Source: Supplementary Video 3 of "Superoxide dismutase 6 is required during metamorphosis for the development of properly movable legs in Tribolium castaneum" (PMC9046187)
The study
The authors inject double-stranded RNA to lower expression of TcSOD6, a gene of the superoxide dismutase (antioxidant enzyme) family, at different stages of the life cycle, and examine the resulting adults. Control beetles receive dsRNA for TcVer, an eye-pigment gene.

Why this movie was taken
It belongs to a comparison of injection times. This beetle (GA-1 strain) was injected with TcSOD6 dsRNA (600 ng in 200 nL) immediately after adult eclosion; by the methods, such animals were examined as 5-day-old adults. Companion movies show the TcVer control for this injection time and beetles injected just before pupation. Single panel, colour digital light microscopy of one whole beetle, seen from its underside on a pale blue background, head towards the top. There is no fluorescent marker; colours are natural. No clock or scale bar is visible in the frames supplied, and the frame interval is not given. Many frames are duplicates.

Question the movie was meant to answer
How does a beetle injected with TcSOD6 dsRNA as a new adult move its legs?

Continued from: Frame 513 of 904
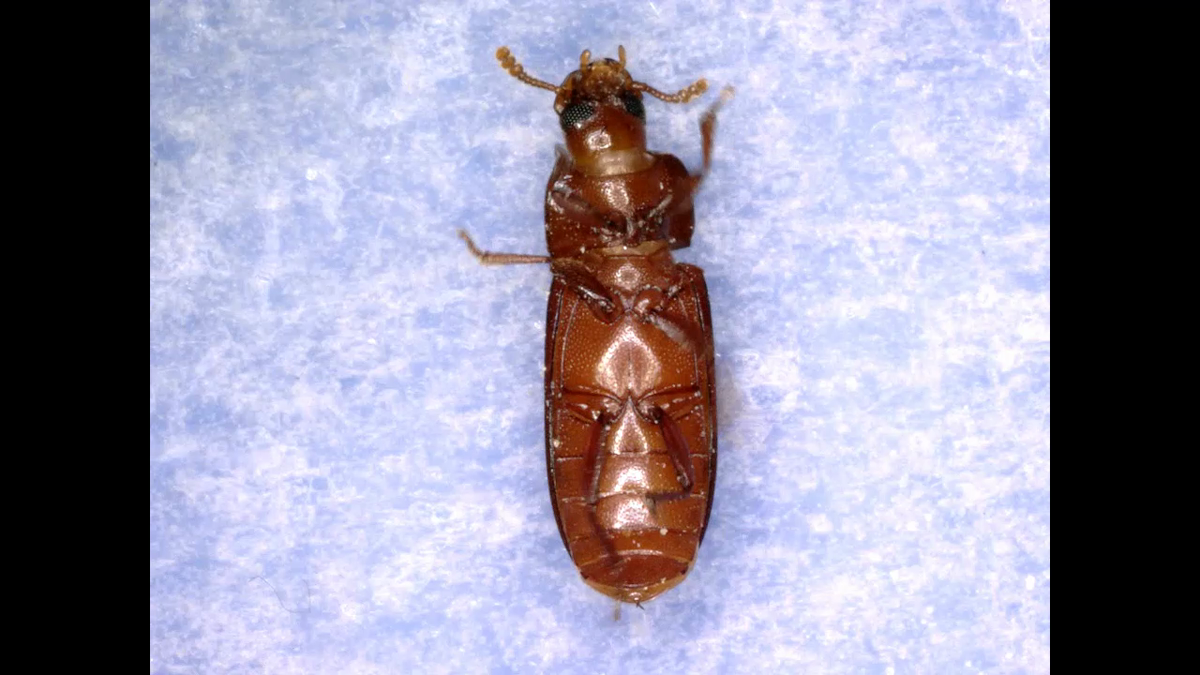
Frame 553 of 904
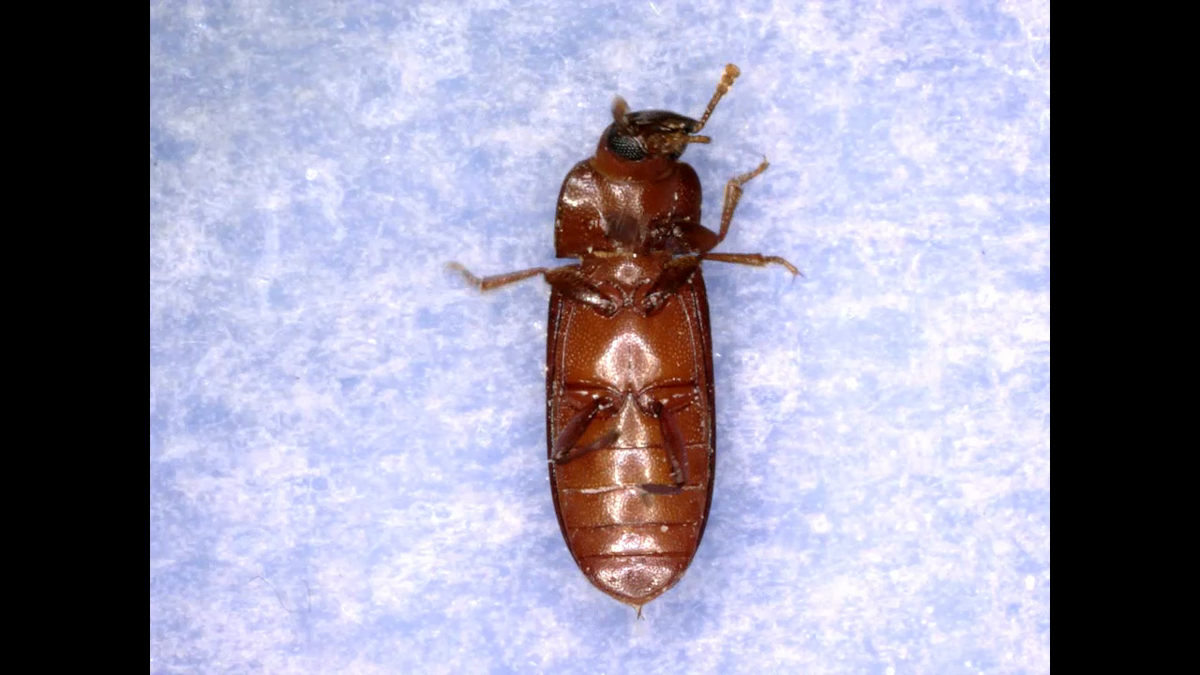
The beetle keeps cycling its left middle and hind legs, then begins another leftward tuck of its front end without righting. The left middle leg folds as the left hind leg swings out fast enough to smear, reaches outward when that leg refolds, and repeats the sequence. This strengthens the case for same-side coupling across the thoracic ganglia. The hind legs do not strictly alternate, since both briefly flank the abdomen.

The forelegs now divide their roles: the left stays outstretched with small angle changes, while the right repeatedly sweeps out beside the head and back over the prothorax. The left foreleg may be seeking purchase with the extended right middle leg, which walking insects often pair diagonally. That middle leg is outstretched before the twist and moving as it begins, weakening my idea that it specifically braces against it.

The head retracts, hiding the neck membrane, and bends ventrally to the left. Neck muscles still respond, but the abdomen barely follows.

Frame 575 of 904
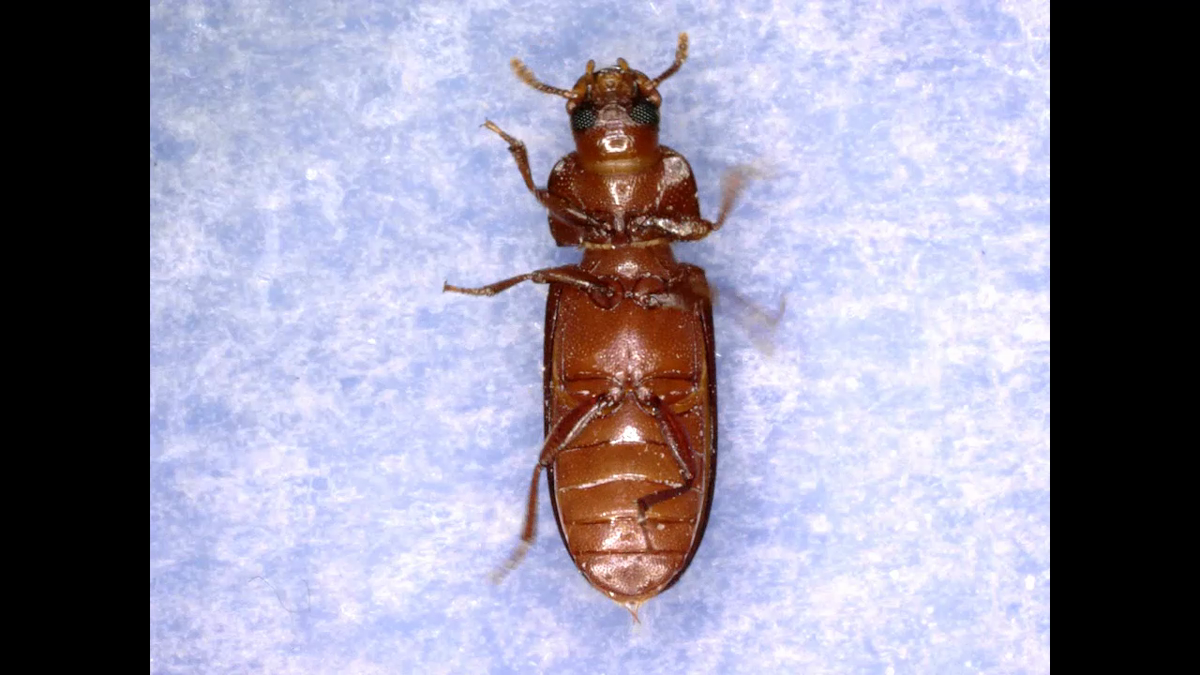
The beetle releases its leftward tuck and returns to forward searching, while the legs swap roles between sides. The head snaps back into line, then stretches forward more slowly, exposing the neck membrane and opening the joint to the mesothorax. Neck and prothoracic extensors have probably taken over from the flexors.

The right middle leg pulls back beside the thorax, then swings outward fast enough to smear, a large stroke that again argues against weak drive. The forelegs also trade tasks: the right is held out and reaches forward beside the head, while the left now sweeps. The hind legs reverse phase, with the left swinging out, both flanking the abdomen, then the right extending as the left folds.

The left middle leg stays out while the left hind leg extends, weakening my case for consistent same-side coupling. Interleg coordination is probably flexible without load on the legs. The underside tilts again and bares the pale cuticle behind the hind-leg bases, so the trunk is probably arching as it did in the earlier four-leg spread. This still produces no righting.

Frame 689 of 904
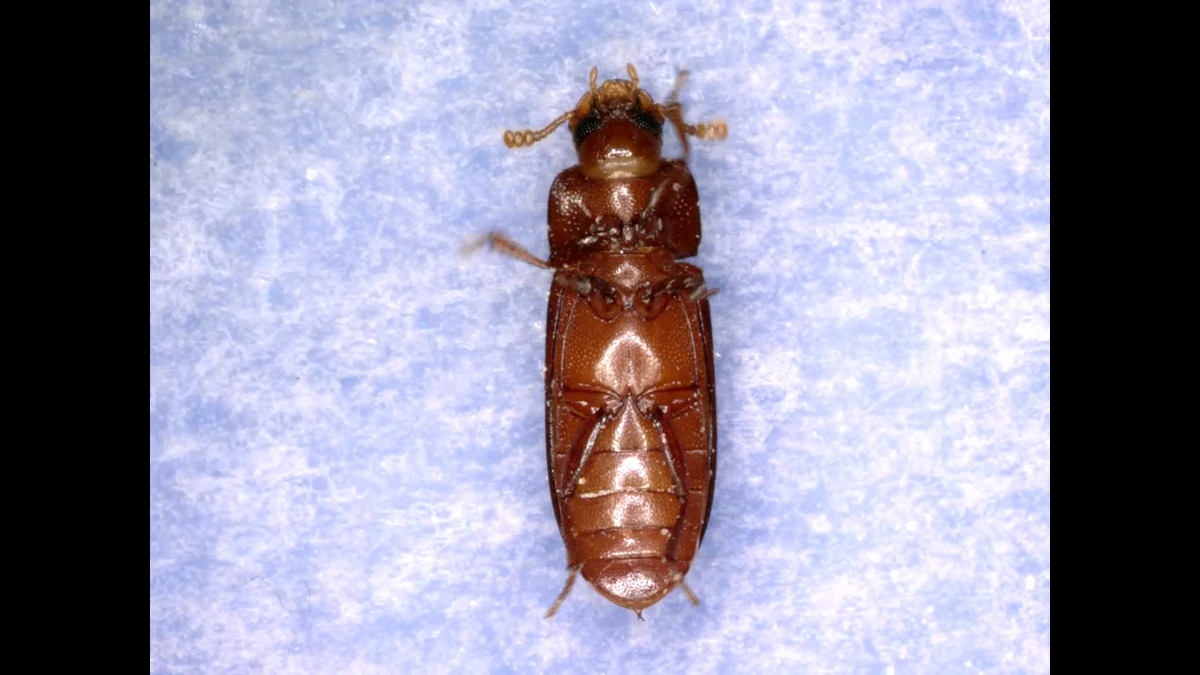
The beetle stops twisting its front end and holds its head and prothorax in line while the abdomen moves and the legs keep cycling. The head draws back early, with mouthparts foreshortened and antennae spread, and then barely moves. Neck muscles are probably holding it tilted back, perhaps bracing on the substrate, so this quiet phase need not mean weakness. In the same early frames the abdomen lifts or draws in until the wing-cover tips show beyond it, then settles. Posterior trunk muscles are thus also at work, as in the earlier arch.

Both middle legs now cycle. The right one sweeps back along the thorax, smeared repeatedly, while the left alternately reaches out and folds. The long-outstretched right leg was therefore in a temporary role, which counts further against a fixed one-sided deficit.

The hind legs first swing out together several times. The right is then held out for a while before staying mostly folded as the left keeps stroking, and both finally flank the abdomen nearly symmetrically. The left middle and hind legs often reach out together, so same-side alternation is not obligatory. The left foreleg ends swept forward beside the head. Leg drive persists without righting, and any TcSOD6 effect still needs the TcVer comparison.

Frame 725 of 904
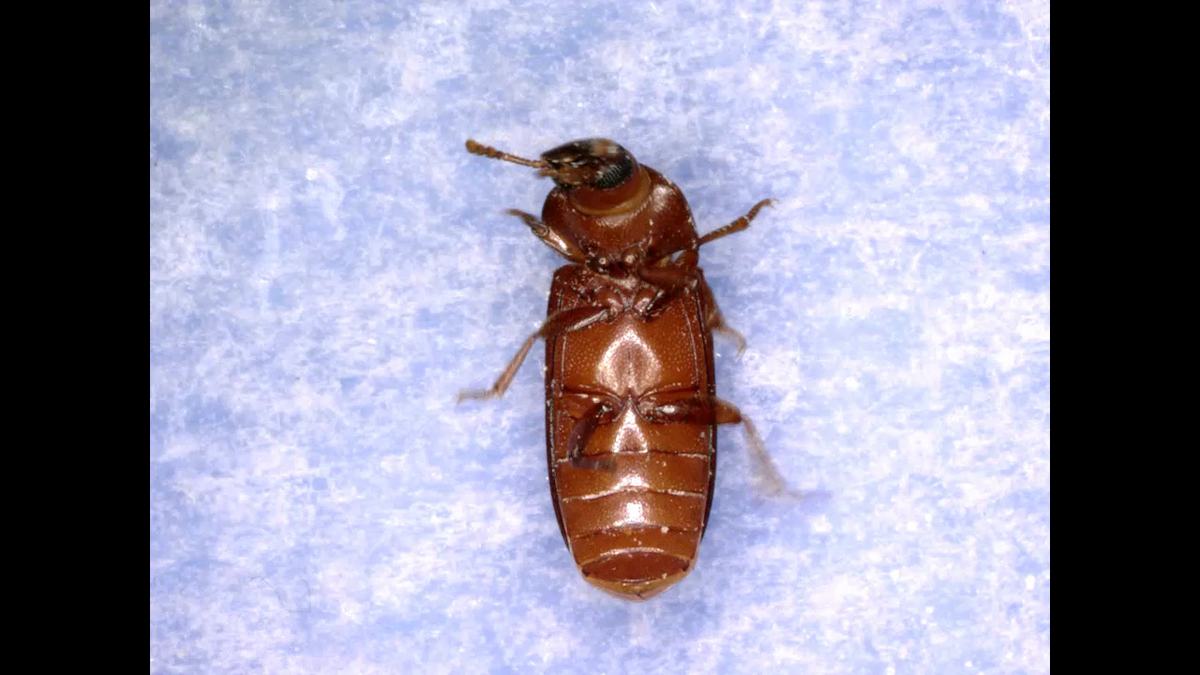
The beetle ends its straight, head-back hold and drives a strong front-end twist toward its right, probably another righting attempt. The head stays extended at first, then bends ventrally and rightward, with the prothorax following until the left eye faces the viewer. Earlier hard tucks mostly went left, so this argues against a fixed one-sided bias in neck and prothoracic drive. The abdominal tip also foreshortens, suggesting that some trunk pitch accompanies the twist, but the body does not roll over.

The left hind leg extends, the right swings out as the left folds, then the left swings again, smeared by its speed. Both fold briefly before the left re-extends, so the pair works largely in opposite phase. The right middle leg reaches out, folds through blurred swings, and reaches out again. As the twist deepens, the left foreleg stays spread while the right foreleg folds forward beside the prothorax, perhaps as an outrigger and a pivot. Vigorous drive thus persists without visible purchase.

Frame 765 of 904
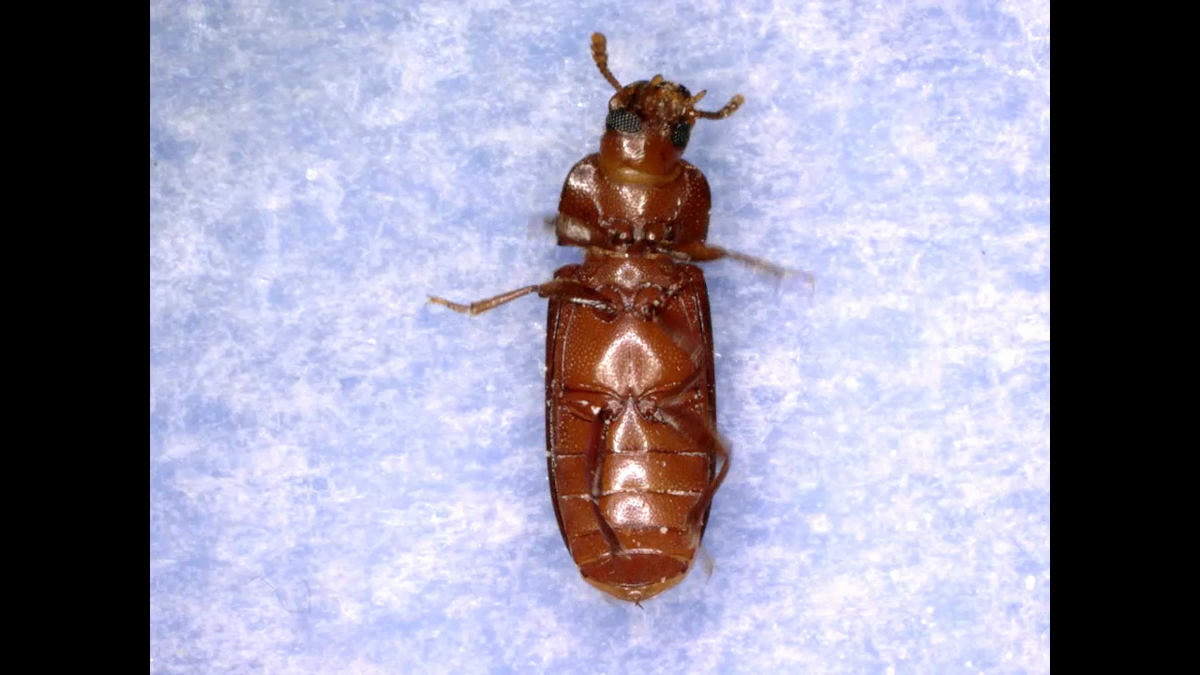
The beetle releases its rightward twist into two rapid rounds of head tucking and extension, while its legs fall into a partly tripod-like pattern. The head first comes back toward the midline and snaps forward, opening the joint behind the prothorax. It then tucks hard ventrally, mouthparts toward the viewer, and re-extends with a slight leftward roll, so neck flexors and extensors probably still alternate quickly.

At the start and end, the left foreleg and right middle leg reach out, with the left hind leg outstretched or emerging. In between, the left middle leg twice reaches out while the right middle and left hind legs fold, once with the right hind leg emerging. Walking insects commonly group legs this way, so thoracic circuits probably still generate this coordination without normal loading. It restores support for same-side coupling, though the match is imperfect. The abdomen stays in place and the beetle remains on its back.

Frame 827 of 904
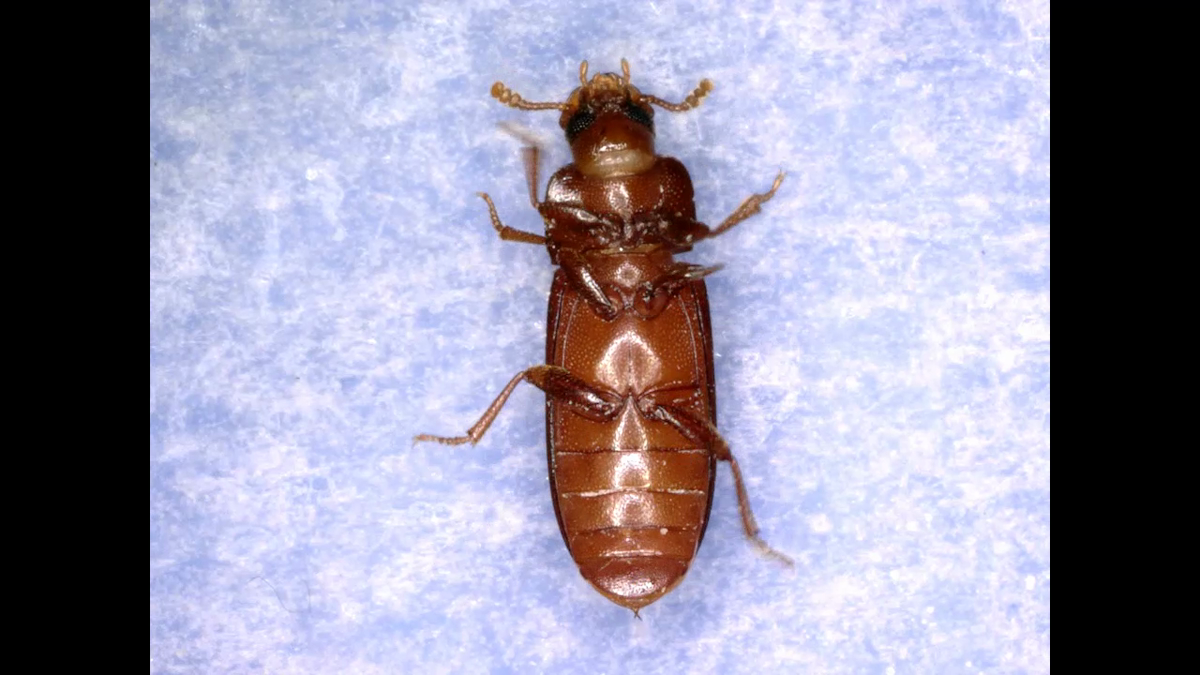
The beetle releases the slight leftward roll of its front end while its legs keep cycling. The right eye stays turned toward the viewer at first. The head then squares up fairly quickly, the antennae spread evenly and the pale neck membrane shows on both sides, so neck muscle activity has probably rebalanced between sides.

The left hind leg swings out about every eight to ten frames, and the left middle leg tends to fold as it emerges and reach out as it refolds. This supports same-side coupling between thoracic ganglia. The right hind leg, however, is held outstretched for two long stretches while the left swings past it, so the hind legs overlap rather than alternate.

The right middle leg and left foreleg remain mostly outstretched, adjusting their angles, even while the left middle leg is also out. This weakens my tripod reading: this diagonal pair is probably searching or bracing while the other legs step. The right foreleg sweeps across the prothorax to beside the head. The abdomen stays put, with no righting.

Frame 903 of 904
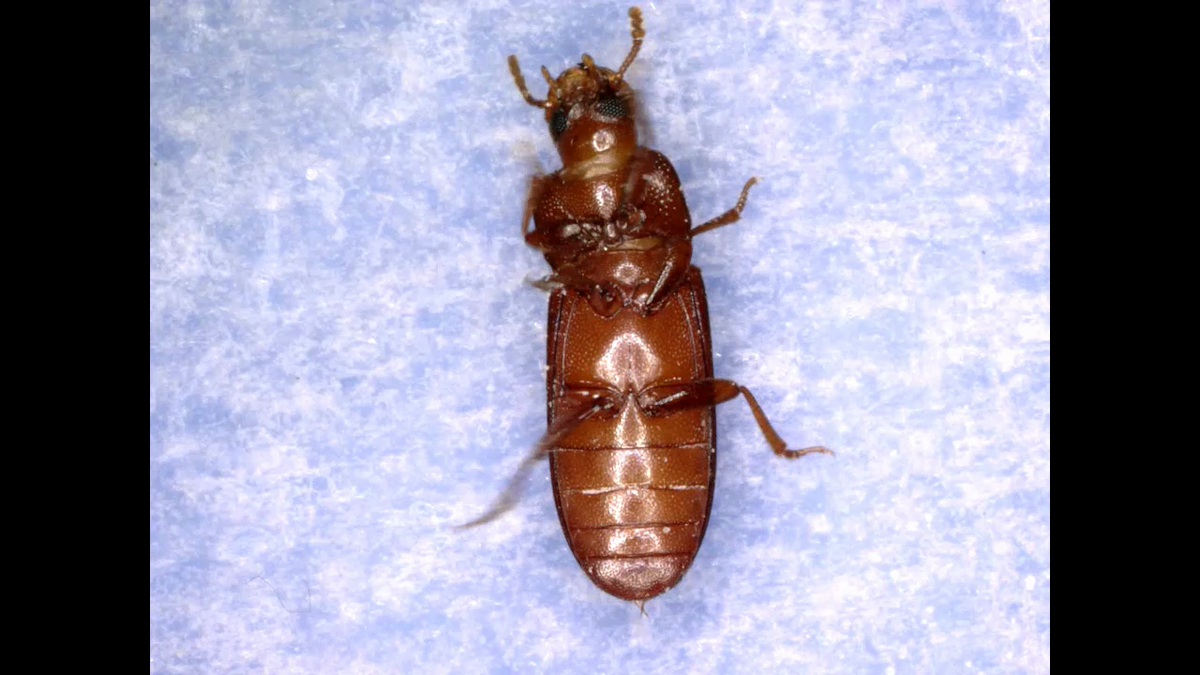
The beetle runs two more rounds of head tucking and extension, then twists its front end to its right in another probable righting attempt. Each tuck turns the head ventrally and hides the neck membrane. Each extension re-exposes it, so flexors and extensors probably still alternate. The prothorax then rolls, exposing its left flank, while the abdomen barely follows.

The right foreleg and middle leg reach out side by side as the left foreleg sweeps. The right middle leg then swings backward and folds, and the left middle leg ends reaching forward. The diagonal pair I proposed was therefore temporary. The left hind leg keeps stroking through both tucks while the right stays mostly folded. The right then joins in and both extend together at the end, so the two sides can be driven separately.

All six legs are still driven vigorously, with no lasting paralysis, but coordination varies and the beetle never rights itself. The companion TcVer beetle, also on its back, cycles its legs and swings its head about as widely, and it too stays supine in the frames checked. Supine struggling is therefore the simpler explanation, with only one animal per treatment.

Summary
Motor neurons in the thoracic ganglia drive the leg muscles. In other insects, rhythm-generating circuits set the stroke, and joint and load sensors adjust it. This supine beetle, injected with TcSOD6 dsRNA as a new adult, keeps that system active throughout; times are frame numbers because the interval is unknown.

From frames 1 to 173, its forelegs sweep and its hind legs and left middle leg cycle, the hind legs often every eight to ten frames, while the right middle leg mostly stays outstretched. The head tucks repeatedly from about 49. By 287 the right middle leg swings too, as the trunk arches and the front four legs spread. By 335 the hind legs are cycling again and the front end tucks.

From 367 to 560 the head and prothorax twist and tuck, mostly leftward, probably to right the body. From about 577 to 600 the abdomen lifts or draws in again, and until about 703 the head stays in line while the right middle leg cycles vigorously. Rightward twists follow near 725 and 903. The beetle never rights itself.

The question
This beetle moves all six legs actively, with large and often fast swings, folding and extension, and shows no lasting paralysis or fixed posture. The movie answers that clearly for one supine animal. The right middle leg, outstretched at 1, 173 and 401, swings by 287 and again at 689, arguing against a one-sided deficit.

The companion movies support near-normal movement. The TcVer beetle of the same injection time also cycles its legs on its back, with hind strokes about 12 frames apart against 10 here, and swings its head about as widely. The beetle injected with TcSOD6 dsRNA before pupation barely moves its legs beyond its body outline. So injection after eclosion does not reproduce that severe restriction here. Knockdown is not shown, there is one animal per movie, and equal frame rates are assumed. A mild loss of strength or walking speed could be missed; TcSOD2 knockdown beetles, for example, were found slow by a walking test [PMC4937408].

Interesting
First, the front end twists strongly while the mid-body stays almost fixed (401, 725, 903). The head swings over roughly a seventh of body length, the mid-body by under one percent. The TcVer beetle does much the same, so this is probably ordinary struggling. I am confident of the pattern, not the cause. Vigorous leg flailing helps overturned cockroaches roll upright [PMC8315797]. Testing righting on rough, smooth and non-stick surfaces would show whether grip is limiting.

Second, left middle and hind legs tend to move in opposite phase (173, 553, 827), but move together between 575 and 689. The tendency is weak over the whole movie, and the middle leg can cycle faster (1 to 33). Thoracic circuits may couple these legs flexibly when load feedback is weak. I am moderately confident. High-speed leg tracking, supine and walking on a treadmill, would measure phase.

Third, the abdomen moves on its own in two bouts (about 263 to 301 and 577 to 600), showing the wing-cover tips beyond it. The first comes with a held four-leg spread, the second with fast leg cycling. It may help pitch the body, or be unrelated to righting. I am sure of the movement, unsure of its role. Side-view video with force measurements under the wing covers would test this.

